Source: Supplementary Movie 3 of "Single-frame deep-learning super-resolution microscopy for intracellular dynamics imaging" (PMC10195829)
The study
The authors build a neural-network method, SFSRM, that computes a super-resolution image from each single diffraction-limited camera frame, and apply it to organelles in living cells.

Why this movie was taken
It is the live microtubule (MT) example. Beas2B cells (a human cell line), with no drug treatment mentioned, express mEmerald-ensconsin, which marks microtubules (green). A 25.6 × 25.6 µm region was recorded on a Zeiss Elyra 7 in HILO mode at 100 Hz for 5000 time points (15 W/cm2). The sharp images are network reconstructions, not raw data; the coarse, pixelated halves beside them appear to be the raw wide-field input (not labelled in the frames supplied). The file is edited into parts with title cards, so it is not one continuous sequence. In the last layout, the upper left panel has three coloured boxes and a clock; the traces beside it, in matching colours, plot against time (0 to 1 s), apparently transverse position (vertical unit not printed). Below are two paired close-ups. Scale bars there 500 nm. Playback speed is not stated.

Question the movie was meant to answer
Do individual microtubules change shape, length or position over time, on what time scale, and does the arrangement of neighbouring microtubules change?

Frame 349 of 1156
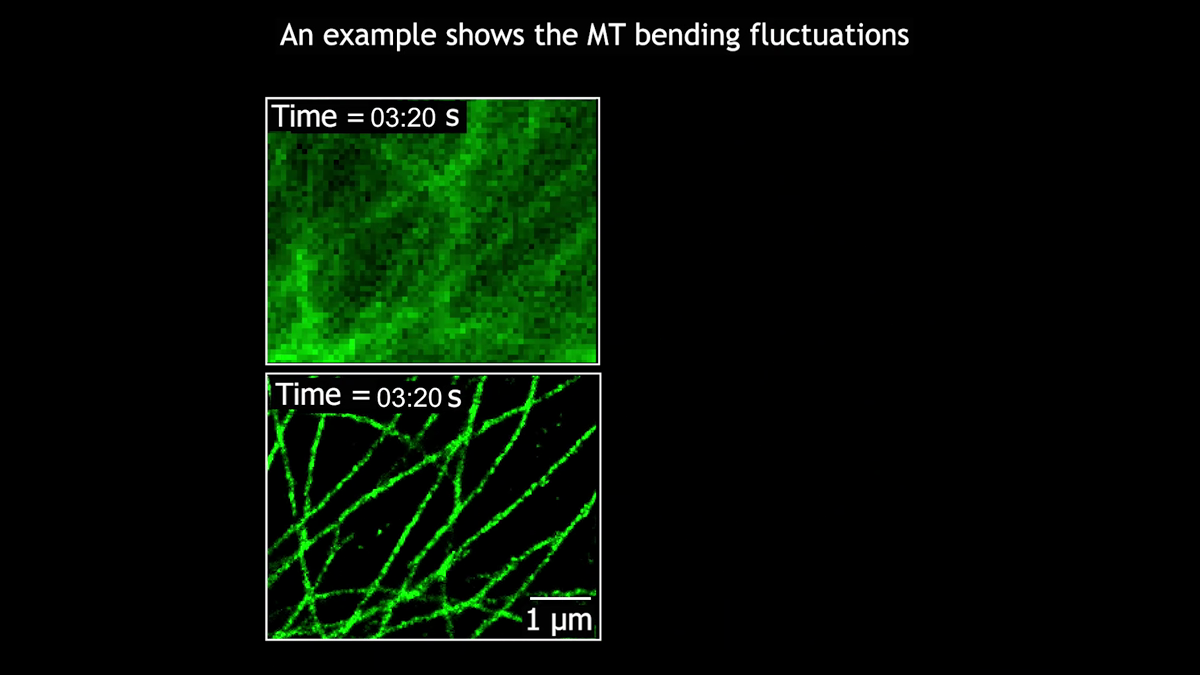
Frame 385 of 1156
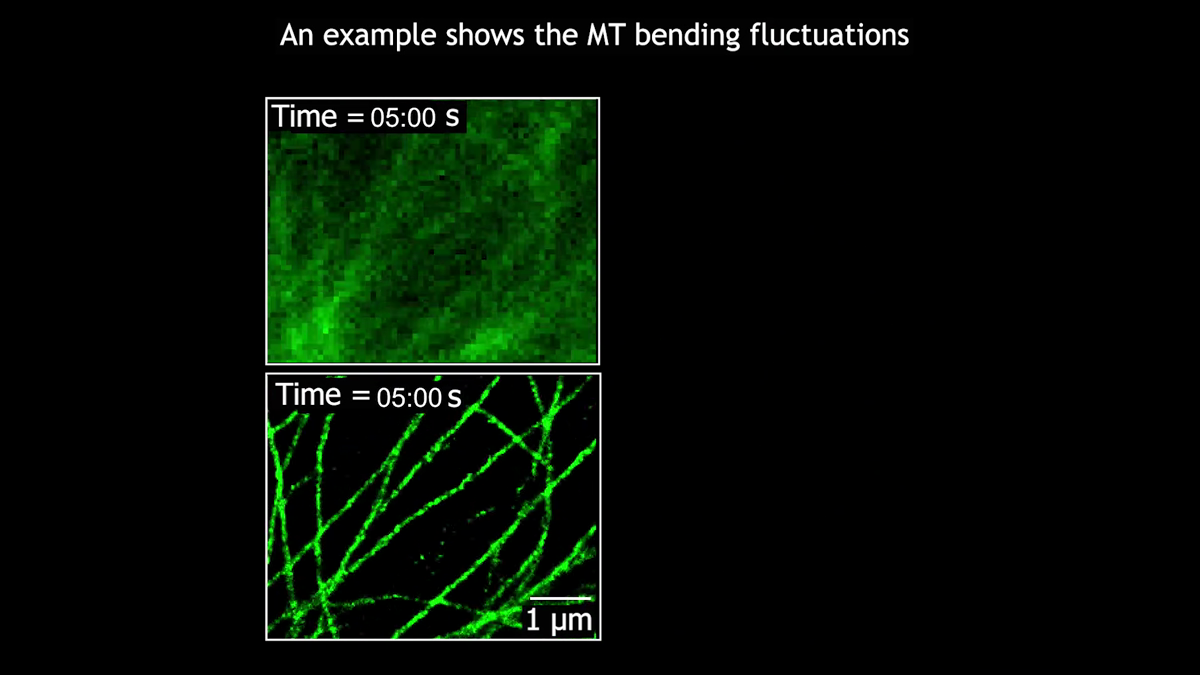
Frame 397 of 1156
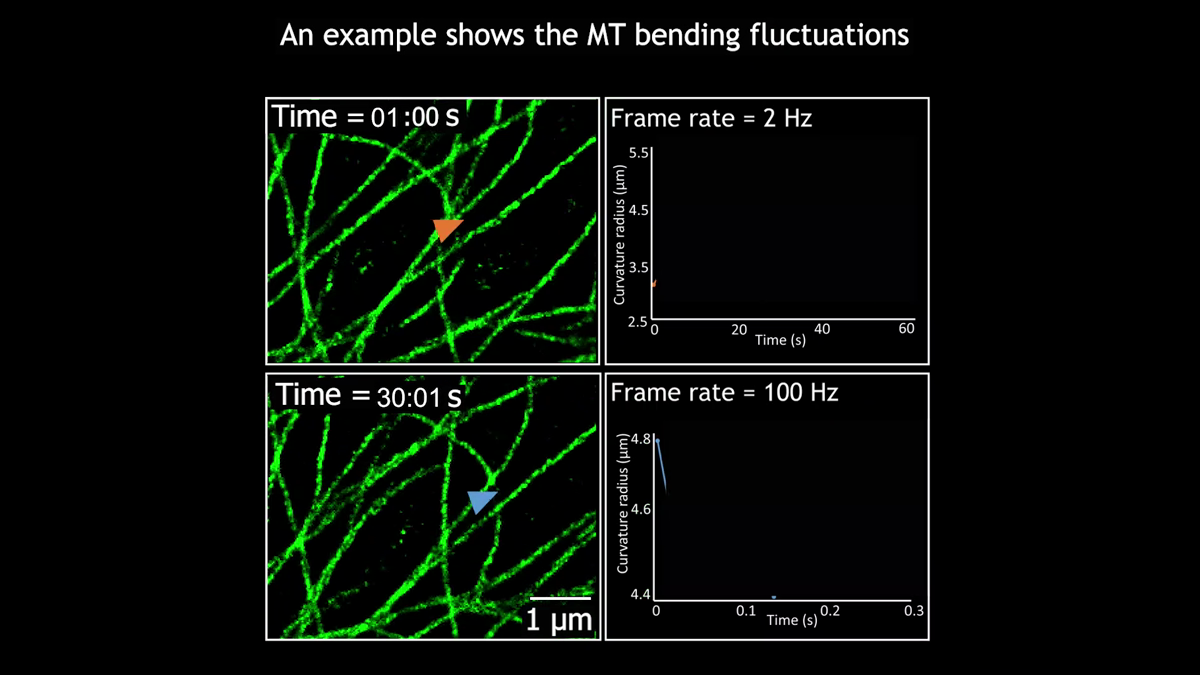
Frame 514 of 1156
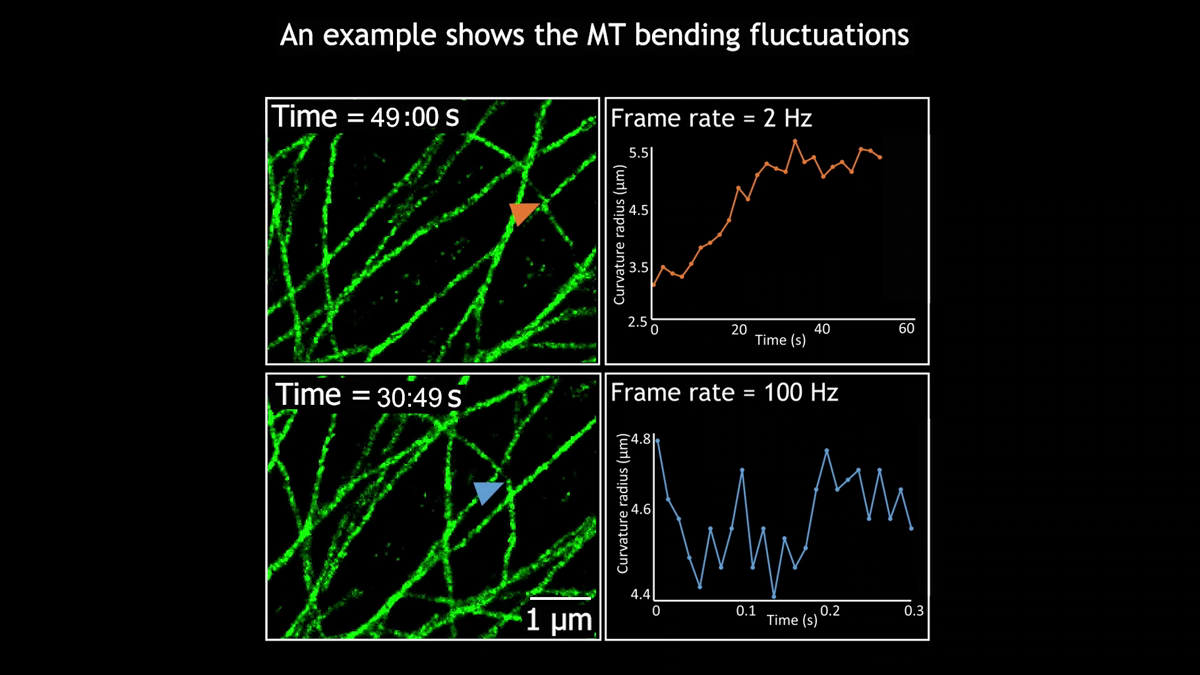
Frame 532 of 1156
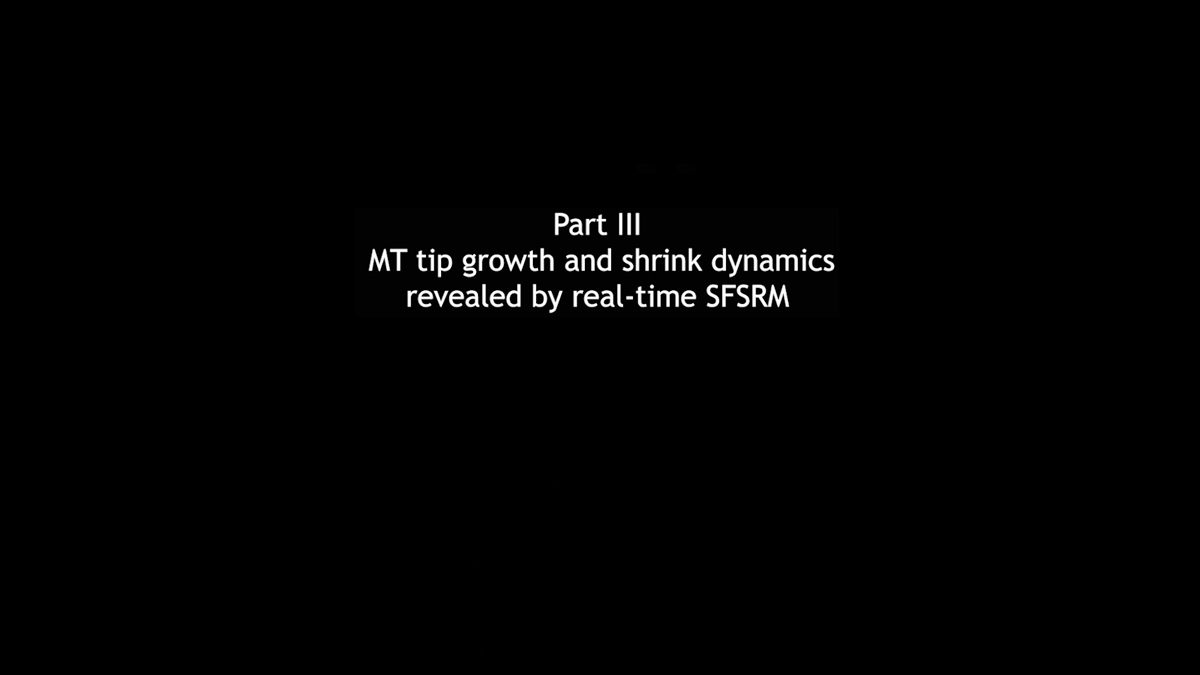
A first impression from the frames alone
The arch may unbend in sub-second steps, with the fast record falling inside the slow unbending. Seen: the slow radius rises from about 3.2 to 5.3 µm over about 25 s, most steeply and unevenly near 16 to 24 s on its axis. The fast trace is not simply flat. It falls over about 50 ms, stays mostly near 4.5 µm with one spike, then rises at about 0.18 to 0.20 s and remains mostly near 4.6 to 4.7 µm to the end. The notes could not reconcile the fast clock (30:01 to 30:49) with the slow one. If the fast clock counts 10 ms frames in sixties, as other clips here do, 30:01 is about 18.0 s. There the slow radius is close to the fast values, and the fast burst sits on the steep part of the unbending. Inference: part of the slow relaxation could occur as short yielding events, such as a crosslink or motor letting go, rather than smooth viscoelastic creep. The step is only about 3%, so correlated fitting error remains a serious alternative.

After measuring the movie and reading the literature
No proven step in an unbending microtubule
The half-second fast recording does fall inside the slow opening of one bent microtubule, as the paper's supplement already plots, but a sudden yielding step could be neither shown nor ruled out: the arch slides sideways about 0.2 micrometres, unevenly, and its neighbours are just as uneven.

One bent microtubule in one Beas2B cell opens over about 25 s. Does it open in sub-second steps, as a 3% rise in the 100 Hz radius trace might suggest? Two tests the claim needs are missing or weak, so they come first. The full 5000-frame record is not supplied, and my radius fit scatters by 5.5%, recovers only about 70% of an imposed change, would find a 2.6% step at most 14% of the time, and missed the slow rise in the 1 Hz clip. Radius can therefore neither prove nor exclude the step.

The trace is drawn as described, and the fast record does lie within the slow unbending. Its first image is the slow clip's 16 s image (NCC 0.98), and its 50 distinct images cover 16.0-16.5 s, not 18 s. Supplementary Fig. 23b already plots that nesting, just before the steepest rise. Its curve for this window dips and recovers at 3.7-4.1 um; the movie's runs at 4.4-4.8 um with half as many points on a 0.3 s axis. The two do not correlate, and neither shows a change point beyond autocorrelated noise (p = 0.20 and 0.28). The movie's plot cannot carry a claim about five of its grid units.

Position tells more. In this one arch the lower limb moves about 204 nm outward in half a second, while seven of seven neighbouring segments move 4-42 nm. That excludes stage drift. The motion is not perfectly smooth: a line plus a step beats a line in four of five contour blocks, none significant after correction, and jointly the blocks kink at 0.23 s (p = 0.003), with a larger fitted radius just after. This speaks against a simple creep and partly for the first reader. Two results hold it back. The kink is at neither possible time of the drawn rise, and the same test is positive among the neighbours, in 15 of 21 sets of five. Irregularity is thus not particular to the unbending arch, or the noise model is too lenient.

In the 1 Hz clip, the apex move from 16 to 17 s is the largest of 23, so advance may be bursty over a second; that is one event on a noisy track.

Seen: uneven sliding and bending. Untested: its cause; no motor, crosslinker or pinning site is labelled. Similar one-way moves are in Supplementary Fig. 24c, and bend relaxation after pin release is known in LLC-PK1 cells (PMC4790857). The finding is ordinary motion already shown in the paper, with an inconsistent movie plot.

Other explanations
1. Genuine sub-second yielding (crosslink or motor release): ~15%. For: joint kink at image 23, p = 0.003, stable over 5 tracker settings; radius higher afterwards. Against: equally significant steps in neighbours (15 of 21 sets); wrong time for the drawn rise; no match between traces; 0 of 5 blocks significant after correction.
2. Nearly steady viscous slide: ~25% as a description of the lower limb alone. For: BIC line 325 v single step 389; spread of slopes among five 0.1-s windows no more than noise (p = 0.53). Against: line-plus-step better in 4 of 5 blocks; the upper arch is not linear.
3. Reversible thermal or active bending, the authors' reading: compatible with the best explanation. For: lag-1 0.66 in SI trace, 0.43 in mine. Against: shared reconstruction error between contour points can look alike.
4. Stage drift or focus: <3%; neighbours 4-42 nm, authors <10 nm in 50 s.
5. Network misplacement of the whole sweep: ~5%; 50 single-frame reconstructions agree, but no raw 10-ms frames are shown and the 1-s wide-field arch is faint. Small kinks of 20-50 nm are close to the authors' fixed-cell misplacement (within 25 nm).

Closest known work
Nearest opened: PMC4790857 (passages), Transient Pinning and Pulling: in LLC-PK1 cells bends form against transient pinning points and relax when these release, over tens of seconds, with dynein forces. Same: slow bend relaxation, release proposed. Differs: photobleach marks, no 10-ms record.
PMC10195829 (source, opened): same filament and nested record (SI Fig. 23b), same class of rapid one-way move (SI Fig. 24c). No step claimed.
PMC12127793 (passages): vimentin filaments confined for seconds, then directional jumps in the model; different filament.
PMC11697242 (search listing only): microtubule curvature in fibroblasts. Pallavicini et al. 2014 seen only as a reference inside PMC12127793.
Left as new: at most that one arch limb slid ~0.2 um in 0.5 s with an irregular shape change at 10-ms sampling.

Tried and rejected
Fast clip at 18.0 s from its clock: rejected by image match to 16 s. Movie trace as subsample or shifted window of the SI trace or my fits: no convincing match; best of 26 lags 0.55 and 0.49. My first wording, an almost steady sweep with no step: withdrawn, since 4 of 5 blocks prefer line-plus-step and a joint kink is significant. Kink as evidence for yielding: not kept, since neighbours give it too, which also suggests the test's noise model is too lenient. Whole-field drift: rejected. Slow-clip radius fit: too noisy to use (1.2-1.8 um, no rise). Absolute radius: mine 1.70 um by the bar against the authors' ~4; diameter or scale issue, not resolved.

